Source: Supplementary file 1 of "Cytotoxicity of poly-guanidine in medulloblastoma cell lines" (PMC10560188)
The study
The authors expose cultured human medulloblastoma cells to GuaDex, a positively charged dextran polymer (about 55 kD) carrying guanidine groups, and test how it interacts with the cells.

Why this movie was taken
To follow the compound and the cells over time in living culture. A monolayer of DAOY cells (SHH-group medulloblastoma line) was put in PBS with 5 µM rhodamine-labelled GuaDex (red) and DAPI (blue, DNA/nuclei). Leica SP5 confocal, 63x, 37 °C, 5% CO2. Images were taken every 5 min for 80 min, then joined in iMovie, so many video frames are repeats or transitions. No clock or scale bar is visible in the first and last frames. Single panel. A control with DAPI and propidium iodide but no GuaDex was also filmed; it is unsure whether any of it is in this file.

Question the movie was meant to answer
Where does the labelled compound go over time, and do the cells and their nuclei change, and when?

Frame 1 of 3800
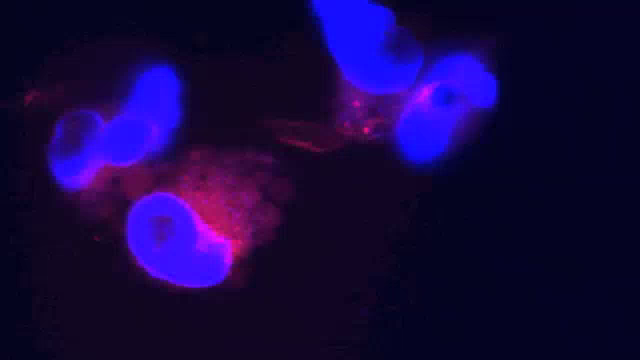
DAOY cells are medulloblastoma cells that grow attached to the dish, each with a large nucleus surrounded by a thin cytoplasm. Their plasma membrane normally keeps out large polymers such as 55 kD GuaDex, but its guanidine groups can pair with negatively charged groups; in glioma cells, uptake followed sialic acid expression (PMC9098561). In other cells, polycations bound this way are often endocytosed, and at high load they can also damage membranes. The experiment asks whether GuaDex stays at the surface, collects in vesicles, spreads through the cytosol or reaches the nucleus, and whether the nuclei then change.

If this opening segment is the GuaDex sample, the polymer already seems to be inside injured cells. It fills grainy cytoplasm beside an indented nucleus, rims that nucleus and two touching ones nearby, and lies over the indented nucleus at about half the cytoplasmic level. The rims fit binding to the nuclear envelope; the weaker interior signal could be entry or out-of-focus light. Pale rounded blebs already fringe the grainy cytoplasm, and puncta near another pair suggest vesicles. The nuclei remain unfragmented. The DAPI-poor area in the indented nucleus is probably a nucleolus, while a round space at the neighbour's nucleus lacks both dyes and is more likely a vacuole. Strong DAPI staining could mean leaky membranes, or high gain.

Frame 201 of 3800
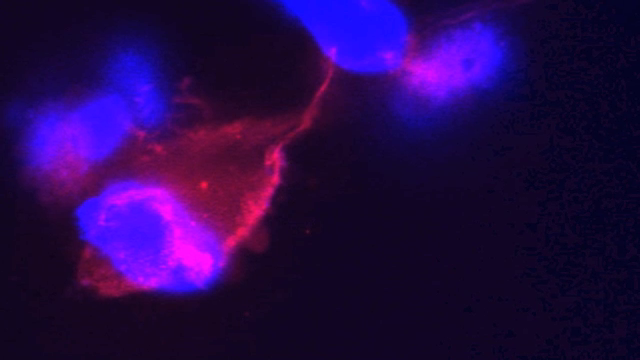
GuaDex now marks more of the cells' surfaces and cytoplasm, but the images cannot separate extra binding or uptake from a different optical section. The grainy cytoplasm beside the indented nucleus first brightens, with its fringe of blebs still in place. In that image GuaDex rims the nuclei more clearly and reaches roughly 60% of the cytoplasmic level over the indented nucleus, with a brighter spot inside that could be a nucleolus. Weak entry is therefore a real possibility, although light from above and below could also contribute. The nucleus gains a small DAPI-positive bud and its nucleolar gap disappears; both could reflect a new plane, so I would not call this nuclear damage yet.

The cell then appears as a thin, spread sheet with a strongly labelled edge and a process reaching the neighbouring cell, which supports reading the earlier streak as membrane. Since several nuclei blur together while this flat cytoplasm sharpens, the section has probably moved toward the attached side. The labelled arcs over the nucleus therefore likely lie in membrane or cytoplasm beneath or around it.

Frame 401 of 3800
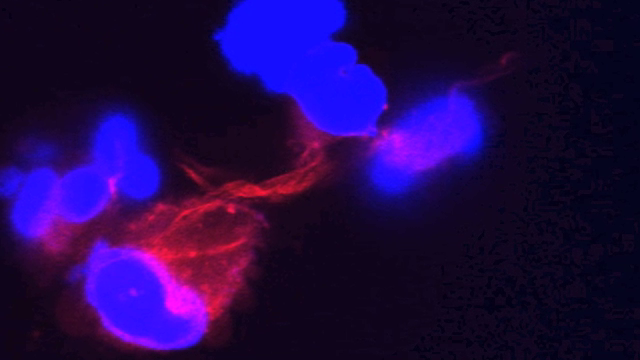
The GuaDex-coated cell body and its link to the neighbour have probably begun to fold or contract. What was a smooth, thin sheet is now crossed by labelled ridges, and the slender process has become a thicker, rope-like band. Membrane ruffling, or retraction of the cell edge, would do this, with GuaDex marking doubled-up membrane. The change arrives in one step, however, and most nuclei sharpen with it, so a higher optical section could explain part of it. The whole group's drift is from editing, not migration.

In this sharper view GuaDex rims the indented nucleus and concentrates in its notch. Its interior is dimmer but not empty, at about 40% of the cytoplasmic level, with one bright dot where a nucleolus or membrane infolding could lie. This is less than in the brighter early image, so label is not building up in the nucleoplasm here, although weak entry cannot be excluded. A thin GuaDex rim also outlines the lower paired nucleus, whose DAPI-stained margin looks lobed, with a small nub beside GuaDex puncta. That could be nuclear deformation or overlapping nuclei, and I see no clear fragmentation.

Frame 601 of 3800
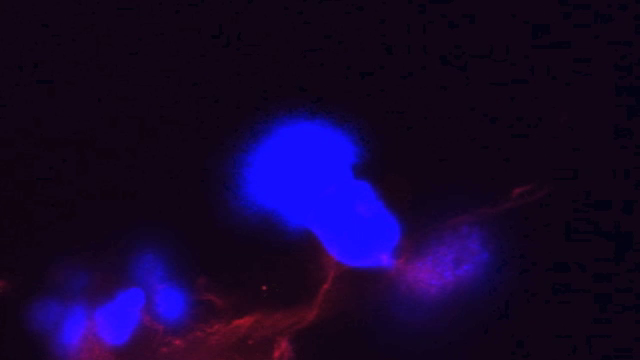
The DAOY cells keep their GuaDex-coated connections through this interval, with no clear sign that the compound spreads through the nuclei. The labelled link to the paired nuclei narrows from a broad band to a thin, kinked strand anchored at their lower edge. Tension drawing membrane into a tether could do this. However, the ridged part of the band fades and then returns while several nuclei blur and partly sharpen, so changes of optical section explain much of it. This weakens my earlier suggestion of folding or contraction.

In the neighbouring cell beyond the pair, GuaDex now looks mottled over the nuclear area as its DAPI signal weakens. Bound patches or vesicles in membrane or cytoplasm above or below the nucleus would fit, but entry into this nucleus cannot be excluded. Its long labelled process remains. The paired nuclei are too saturated to reveal chromatin changes, and the indented nucleus has left the view, so its fate is unknown.

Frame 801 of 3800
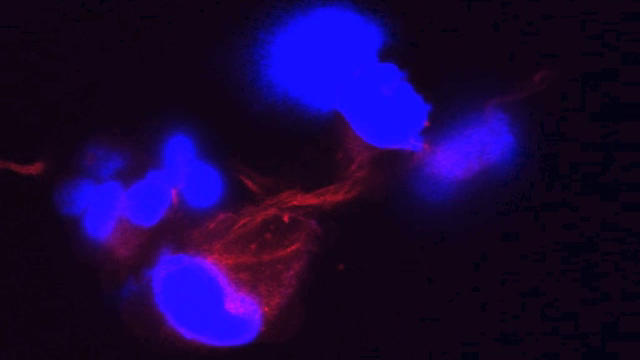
The indented nucleus is back in view and still a single, unfragmented body, with GuaDex gathered in its notch and in the adjoining fan of cytoplasm. Compared with frame 401, which shows much the same section, the fan has lost nearly half its rhodamine and the nuclear interior more than half, so GuaDex is not accumulating here; bleaching, release or a slightly different section could explain the loss. Fine labelled ridges run through the fan into the link to the paired nuclei, probably membrane folds over cytoskeletal bundles. That link is a broad, fibrous band again, so the thin strand was probably one optical section, not a tether under tension.

The smooth edge of the lower paired nucleus is now scalloped, with GuaDex puncta at its tips. Nuclear blebbing or wrinkling would fit, but the change comes in one step as focus shifts, and nothing develops afterward. The bodies I called several nuclei now look like a tight cluster of small, round DAPI lobes, much smaller than the indented nucleus. They could be a fragmented or multilobed nucleus, but they look much the same at frame 401, so this interval does not show fragmentation happening.

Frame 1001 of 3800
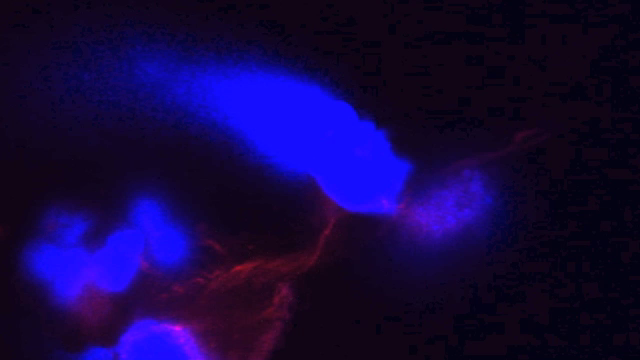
The upper of the paired nuclei changes shape: its DAPI-stained mass, rounded at first, stretches into a long plume that fades away from its partner, in at least two steps. Focus also wanders, but the ridged GuaDex link looks similar before the stretching and at the end, so a shift of section alone explains it poorly. Chromatin spilling from a ruptured nucleus would look like this, but so would a loosely attached cell tilting or lifting out of focus; its blur and saturation prevent a choice. No clear rhodamine extends into the plume.

The lower partner stays in place, and its scalloped margin persists, which makes my earlier suggestion that focus created it less likely. GuaDex still rims the indented nucleus, brightest in its notch. In the neighbouring cell beyond the pair, the nucleus shows DAPI-poor holes, probably nucleoli or uneven chromatin, with rhodamine overlapping them; entry there remains possible but unproven.

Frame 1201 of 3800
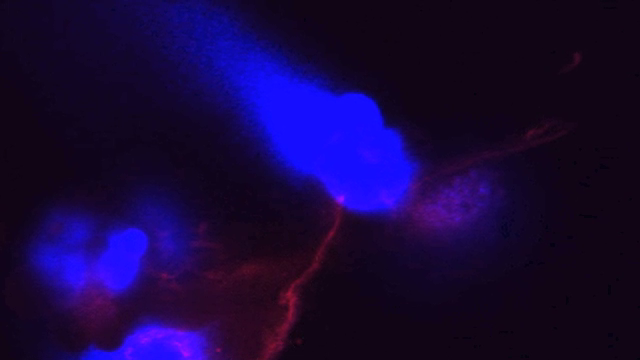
The DAPI-stained plume is still anchored at the lower paired nucleus, but in a single step it narrows and swings to a new angle around that anchor. A change of section might narrow it but would not easily turn it, so the material is probably loosely tethered and moving passively in the medium. Chromatin released from a ruptured nucleus would be flexible in this way, although a detaching, tilting cell could do the same. Rhodamine still does not follow it outward.

Focus moved in the same step, probably toward the attached side: most lobes of the small cluster blur, while the neighbour's long process sharpens. The GuaDex link now runs as one continuous cord into the free edge of the fan while the ridged band fades, so it is probably sheet margin rather than a separate process. Labelled arcs again cross the indented nucleus, which fits membrane beneath it better than entry. The lower partner's scallops now include a large rounded lobe, perhaps a bleb, or an edge newly exposed by the plume's swing.

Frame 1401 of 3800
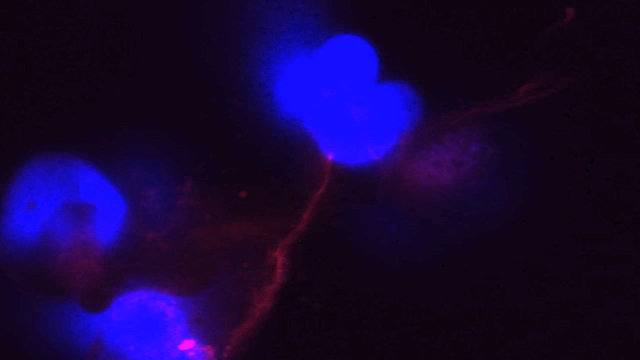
A balloon-like body is probably swelling from the small cluster's cell. DAPI-stained haze beside the cluster's bright lobes first resolves into a C and then, in one late step, into a smooth horseshoe that curves around GuaDex-labelled cytoplasm. The labelled cord looks much the same before and after that step, so a focus shift alone explains it poorly. The new body is dimmer than the lobes it wraps, which suits a membrane bleb filling with leaked, DAPI-binding material better than a nucleus; swelling of a folded nucleus is also possible.

The paired nuclei carry round, DAPI-filled lobes that stand out with a deepening cleft between them, again while the cord is little changed, favouring growing blebs or nuclear bulges over blur. Rhodamine does not fill them. Meanwhile the plume fades, turns more steeply and shrinks to a blurred stub. Loose DNA thinning into the medium would do this, as would a tethered cell tilting further, and part may lie outside the view.

GuaDex still speckles the indented nucleus and forms a bright clump at its edge, probably aggregated or vesicular label. The ridged sheet reappears and fades again, so it reports focus rather than contraction.

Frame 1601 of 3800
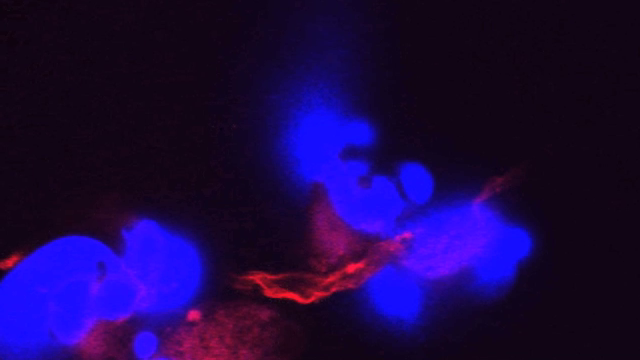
The small cluster's balloon grows here into a large, smooth, DAPI-filled body several times broader than the small nuclei at its base. GuaDex helps to separate the two: rings of label, with grainy cytoplasm beneath them, enclose round DAPI bodies at the base, as expected for nuclei, while only a very faint outline follows the big body. I therefore read the big body as a plasma-membrane bleb filled with DAPI-binding material, perhaps leaked RNA or DNA, rather than as a nucleus. Osmotic swelling after membrane injury would drive this. The section moves upward in both steps, so it could account for part of the apparent growth.

The paired nuclei now look like a group of rounded DAPI lobes, including one apparently separate oval body. Blebbing or nuclear budding would produce this, but the cluster keeps its outline until one late step, when a section through the tips of existing lobes could separate their profiles.

The ridged GuaDex sheet returns in the first step, then gives way to a brighter cord over grainy labelled cytoplasm, probably a higher section. The neighbour's nucleus and its flanking bodies gain DAPI signal, through refocusing or further dye uptake.

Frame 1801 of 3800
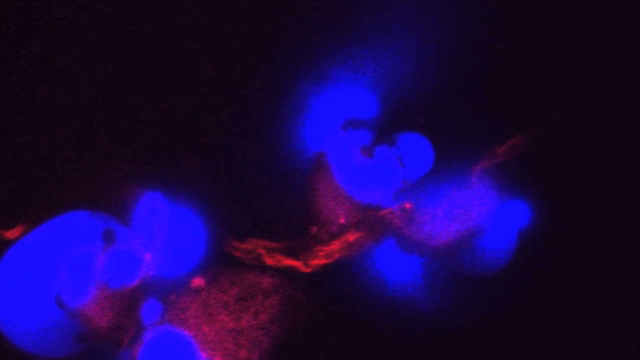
The swollen bodies hold together here. The small cluster's balloon keeps its smooth outline, and small spaces poor in both dyes, probably vacuoles, show where it meets the grainy cytoplasm; GuaDex still rings the small round nuclei at its base without filling them. The paired nuclei's oval body is probably a lobe or bleb, not a shed fragment: in one step it becomes larger and rounder and meets the main mass along a thin, notched DAPI-poor seam. A section nearer its widest part would do this; swelling is possible, but it does not keep growing. The faint plume still rises from the cluster but now leans the other way, so this material is still movable.

GuaDex shows as puncta in the cytoplasm beside the paired nuclei, probably vesicles or surface aggregates. The cord thins to a fine strand ending in a bright dot beside the neighbour's nucleus. Retraction could do this, but the neighbour's DAPI dims in the same step, favouring a new section and weakening my suggestion of further dye uptake. The indented nucleus comes back into view with its grainy, labelled fan; its interior is now nearly free of rhodamine.

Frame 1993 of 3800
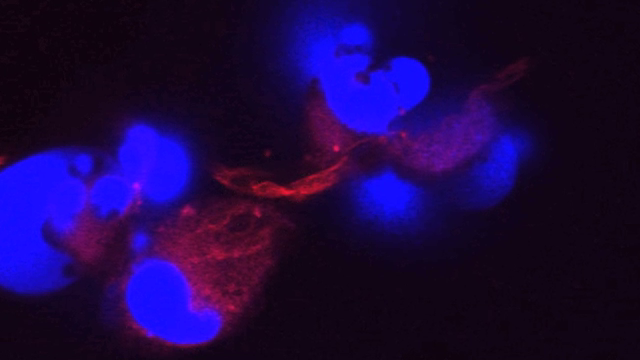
The small cluster's balloon keeps its size, and its base is now bordered by DAPI-poor clefts and rounded spaces, probably vacuoles between the swollen bleb and the cytoplasm it came from. They open in stages; a small round DAPI body becomes distinct in one, and a neighbouring lobe's lower edge turns scalloped. Fluid-filled vacuoles and small nuclear or membrane blebs would fit. However, the satellite body next to the cluster and the neighbour's flanking bodies blur over the same interval, so a shifting section could reveal what already existed.

GuaDex fills the grainy cytoplasm between these lobes, with puncta at their junction, but leaves the DAPI-filled interiors rhodamine-poor. The indented, kidney-shaped nucleus shown from the start is now fully in view, beneath labelled ridges and rings that cross its fan of cytoplasm, probably membrane folds or vacuole rims. It is rimmed by GuaDex, shows no fragmentation, and its interior carries only about an eighth of the cytoplasmic label, far less than at the beginning.

The neighbour's GuaDex mottling persists as its DAPI stays weak, favouring label in cytoplasm above or below that nucleus. The cord again joins the fine strand, which weakens my suggestion of retraction.

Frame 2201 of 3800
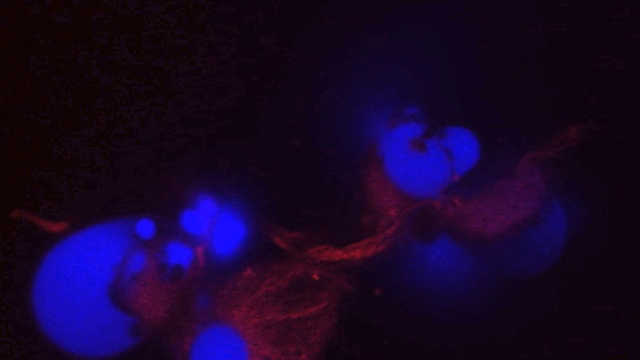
The paired nuclei are probably starting to lose DNA, although a shared dimming hides how much. DAPI falls across nearly all cells in one late step, likely from a changed setting or section, but in the upper part of the paired group it falls by more than half. Earlier saturation prevents a fair comparison with the other bodies, so this alone does not prove release.

With less saturation, the small cluster's balloon appears almost uniform, without nucleoli or chromatin texture. That suits a fluid-filled bleb holding dissolved nucleic acid; swollen, decondensed chromatin could also look smooth. The small round body at its base stays bright, and the satellite resolves into several compact lobes, as micronuclei or fragments of a dying cell's nucleus would, but no piece is seen breaking away.

This is also a better test of nuclear entry: GuaDex is plain in the grainy fan around the kidney-shaped nucleus but nearly absent over its interior. The ridged sheet and cord persist, so the cells keep their labelled connections. The neighbour's GuaDex mottling again outlasts its DAPI signal.

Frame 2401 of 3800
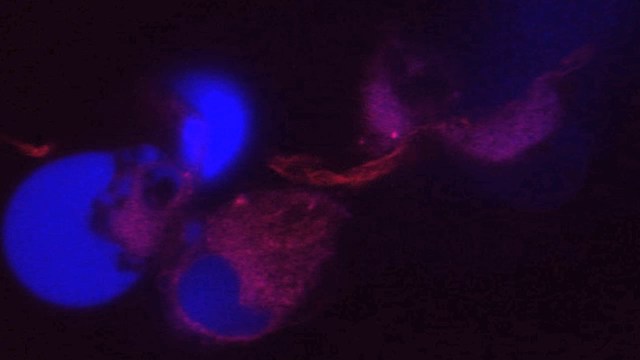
The paired nuclei lose nearly all their DAPI signal here, and probably have ruptured. They were bright lobes in the previous interval; now only a GuaDex-rimmed hollow remains where the lower one was. The section first drops to the attached side, showing the thin cord, but then returns to the ridged fan and band seen before the loss, and the DAPI does not come back. A diffuse DAPI haze spreads beyond the neighbouring cell as the pair empties. Released DNA thinning into the medium would explain both, while the GuaDex-labelled rim persists as a ghost of the nucleus.

The kidney-shaped nucleus also dims by about 40% in a similar section, from DNA loss, bleaching or a setting change. GuaDex fills its cytoplasm and rims it but largely spares its interior. Grainy cytoplasm briefly gains DAPI signal in several cells; RNA binding or leaked DNA could explain this.

The balloon stays smooth, with several small round vacuoles, poor in both dyes, along its base. The satellite blurs and then ends as one large, smooth mass with an inner lobe; this change of section does not show its growth, but argues against separate pieces.

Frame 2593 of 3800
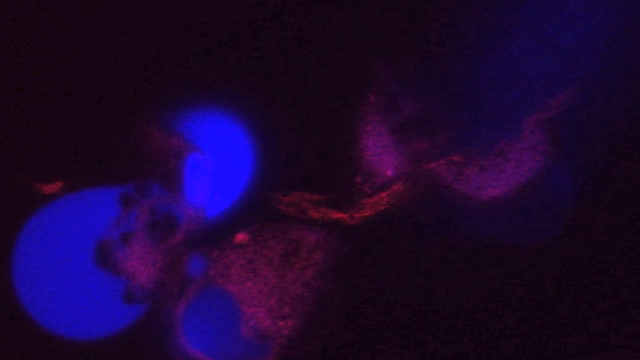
The vacuole-like spaces at the base of the balloon probably are real compartments, since they persist into a new image while GuaDex stays in the cytoplasm around them. In one step, several near its upper end become larger and darker, where small DAPI-positive bodies had been. Fluid entering after membrane or ion-pump injury could swell them. However, the kidney-nucleus cell loses its labelled ridges and becomes grainy in the same step, so a shifted section could equally expose wider parts of existing vacuoles.

The satellite shows a broader profile, its inner lobe still attached, and the small DAPI body between cells sharpens without visibly breaking away from anything. A GuaDex patch on the kidney-nucleus cell rounds into a bead, probably a surface aggregate or vesicle. The kidney-shaped nucleus still carries little rhodamine inside its GuaDex rim. The balloon's interior is equally poor in rhodamine, but if it is a bleb that says nothing about nuclear entry. The paired nuclei remain without DAPI, and the diffuse haze beyond the neighbour persists, which supports real loss rather than focus.

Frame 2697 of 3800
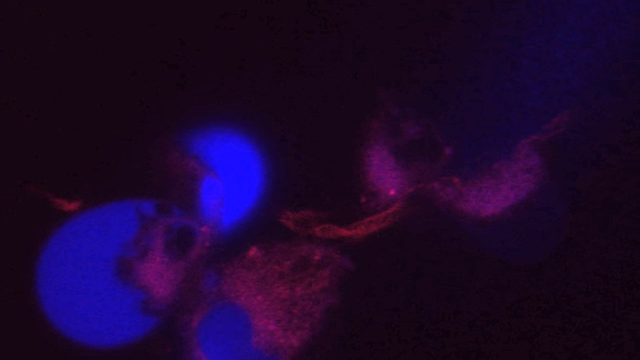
The vacuole-like compartment between the balloon and the satellite now reads as one round, membrane-bounded space: a thin GuaDex rim encloses an interior poor in both dyes, with puncta where it meets the satellite. Neighbouring vacuoles could have fused or swollen. However, the change comes in one step and then holds, while the small DAPI body between the cells dims and the satellite's inner lobe narrows, so a new section through the same compartment is at least as likely. Label in the rim but not the lumen suggests GuaDex has bound the bounding membrane or surrounding cytoplasm without filling the space.

The kidney-nucleus cell regains its labelled ridges and an angular edge, so their earlier loss was probably focus, and its GuaDex bead becomes a less distinct patch, weakening my suggestion that it rounded up. The paired cell beyond the link shows a clear, GuaDex-bordered hollow where its DAPI-stained nucleus was, still without DAPI; an emptied nucleus fits best, although a vacuole there cannot be excluded. The kidney-shaped nucleus still excludes most rhodamine.

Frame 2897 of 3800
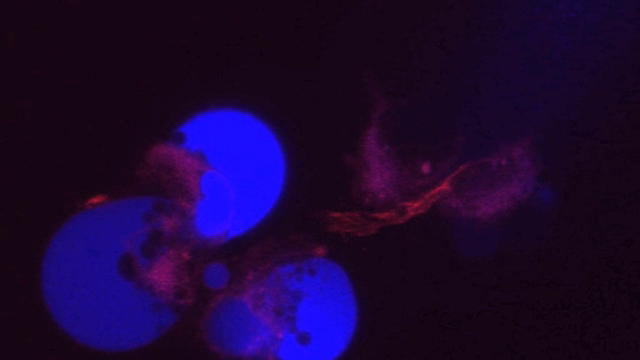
The kidney-nucleus cell balloons here, much as the cluster's cell did before. Its nucleus first brightens with DAPI; in the next step it dims by almost half while a large, smooth DAPI-filled body replaces much of the GuaDex-labelled fan beside it, with clear vacuoles along the boundary. The satellite, the small round body and the link keep their shapes in that second step, so a focus shift alone explains it poorly. A membrane bleb filling with nucleic acid from the nucleus or cytoplasm would fit, and the dim nucleus still visible alongside argues that the new body is not the nucleus itself. The brightening came with a clear change of section, so it may be partly optical.

GuaDex stays in the grainy cytoplasm, with only a very faint line along the new body's margin. The satellite, broader after the refocusing, holds a brighter lobe bordered by a thin GuaDex arc, like the rimmed nuclei elsewhere. That lobe is probably the true nucleus beside a DAPI-filled bleb. Low rhodamine in the big bodies is therefore not evidence of nuclear exclusion. The single large vacuole resolves into several, so fusion is unlikely.

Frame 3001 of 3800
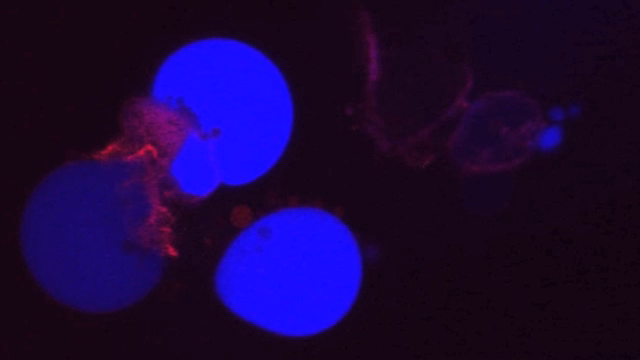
Two cells are probably still ballooning. The satellite widens in both steps of this interval, its radius growing by roughly 15% in all, while the older balloon beside it keeps or slightly narrows its diameter, so magnification cannot explain the growth. Osmotic swelling of a membrane bleb holding leaked, DAPI-binding material would fit, though a section nearer its equator could contribute. Its brighter lobe now protrudes at the base behind a thin GuaDex seam, favouring two adjoining compartments.

In the kidney-nucleus cell, the smooth DAPI-filled body first takes over the section, still holding vacuoles, then becomes almost uniform, with no separate nucleus visible. Vacuoles could have been displaced or lost, but the cord fades too, so the section may now pass above them, the nucleus and the GuaDex-labelled cytoplasm. The older balloon loses DAPI signal as these two fill, through leakage, bleaching or focus.

GuaDex stays out of the bodies' interiors. It forms a ragged, bright edge at the older balloon's base, probably crumpled membrane or aggregates, and a far fainter, continuous rim on the free margins of all three bodies, so their stretched membranes do bind some. In the weakly stained paired and neighbouring cells it marks mainly thin rims, and small DAPI bodies beside one brighten, perhaps blebs or nuclear fragments coming into focus.

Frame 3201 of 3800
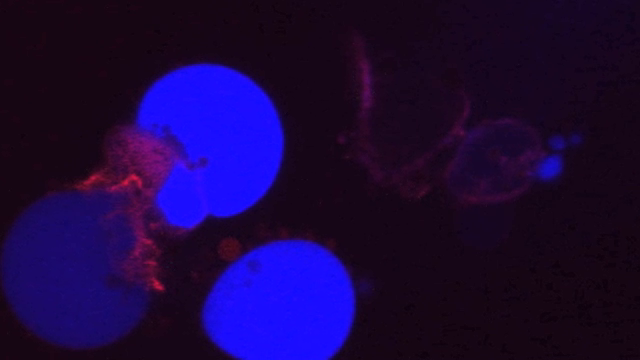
The DAOY cells show no visible change here: all the cells grow, shrink and shift together, as panning and zooming over one held image would produce. This interval therefore adds no time point and says nothing about whether the ballooning has stopped.

The held view does refine my last note. The vacuoles in the former kidney-nucleus cell were not all lost, since a few faint, DAPI-poor ones remain near its upper edge. Beside them sits a round, speckled GuaDex body, with fainter ones along the margin, probably small membrane blebs or surface aggregates.

The satellite's two DAPI-filled compartments still meet at a thin GuaDex seam, with small vacuoles lining the junction with the grainy cytoplasm. A membrane boundary between a nucleus and a swollen bleb would fit, but saturated DAPI hides any chromatin texture that could identify the nucleus. Rhodamine remains largely outside both compartments.

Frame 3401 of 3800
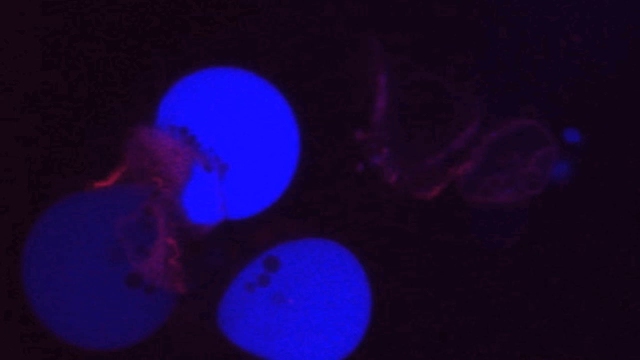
The ballooned bodies have probably stopped growing quickly: in the one new image of this interval, they stay almost the same size relative to their spacing, and after it only the zoom changes. Their margins stay smooth, so the boundary around the DAPI-binding material still holds.

Vacuoles become more distinct in the same step. A row lines the satellite's junction with the grainy cytoplasm, and round, DAPI-poor spaces sharpen in the former kidney-nucleus cell, where only faint ones showed. Further swelling would do this, but a new section is likelier, because GuaDex's ragged edge at the large body's notch becomes a looped rim while the speckled body nearby vanishes. That loop encloses weak DAPI and little rhodamine, so it could be a membrane-bounded lobe or a small nucleus.

GuaDex looks fainter overall, probably from focus or bleaching, but remains on rims, folds and the seam. In the weakly stained cells, folds now cross the interior, suggesting collapsed membrane. Rhodamine still does not fill the DAPI-rich bodies.

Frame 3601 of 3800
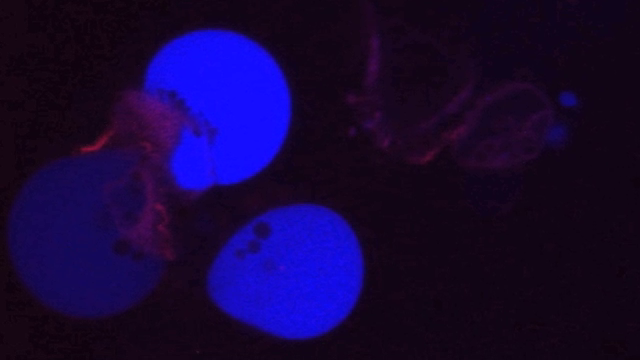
The DAOY cells show no visible change here. The ballooned bodies, their vacuoles, the GuaDex loop and the folds all keep the same shapes and relative positions while the whole group is zoomed and panned, so this looks like one held image and does not show whether swelling has stopped.

The view now takes in the whole outline of the former kidney-nucleus cell's body: smooth, egg-shaped and closed in this section, with its vacuoles clustered to one side. A fluid-filled bleb under pressure would look like this, as could a greatly swollen nucleus.

GuaDex draws a very faint, thin rim along the free margins of the three large bodies, far weaker than on the grainy cytoplasm, the seam and the folds. Their bounding membranes therefore bind some compound. If these are plasma-membrane blebs, stretching may have diluted the label and its binding sites; a nuclear envelope could also carry such a rim, as it did around intact nuclei at the start. Apart from one faint dot, their interiors remain largely free of rhodamine.

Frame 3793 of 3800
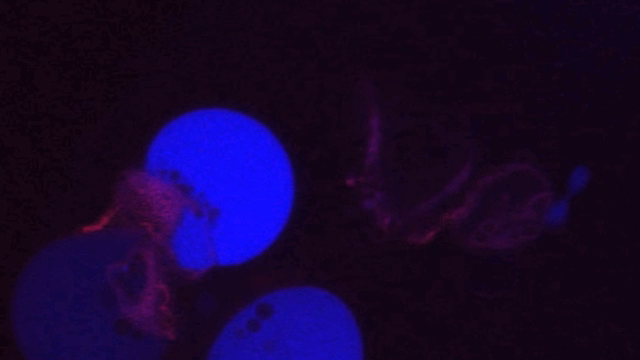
The ballooned DAOY bodies appear to have reached a plateau: one new image arrives early, and the bodies keep their widths and spacing in it, then only the view moves. Their smooth boundaries still hold, and the main vacuoles keep their places.

DAPI dims in all three bodies in that step, including the satellite's smaller lobe, which is now dimmer than the body across the GuaDex seam. Bleaching, focus, or slow loss of dye or nucleic acid could cause this, and saturation had hidden how the two compartments compared before. The present contrast supports two compartments that do not mix freely. Since the smaller lobe keeps a complete GuaDex rim, like the rimmed nuclei seen from the start, it could still be the cell's nucleus.

The small DAPI bodies beside the weakly stained cell now look elongated and almost joined, like a dumbbell; tethered blebs or nuclear fragments would fit, as would a new section.

GuaDex remains on the grainy cytoplasm, rims, folds and loop, without filling the DAPI-rich bodies. The movie therefore ends with injured-looking, swollen cells, but without an identified control it cannot show that GuaDex caused this.

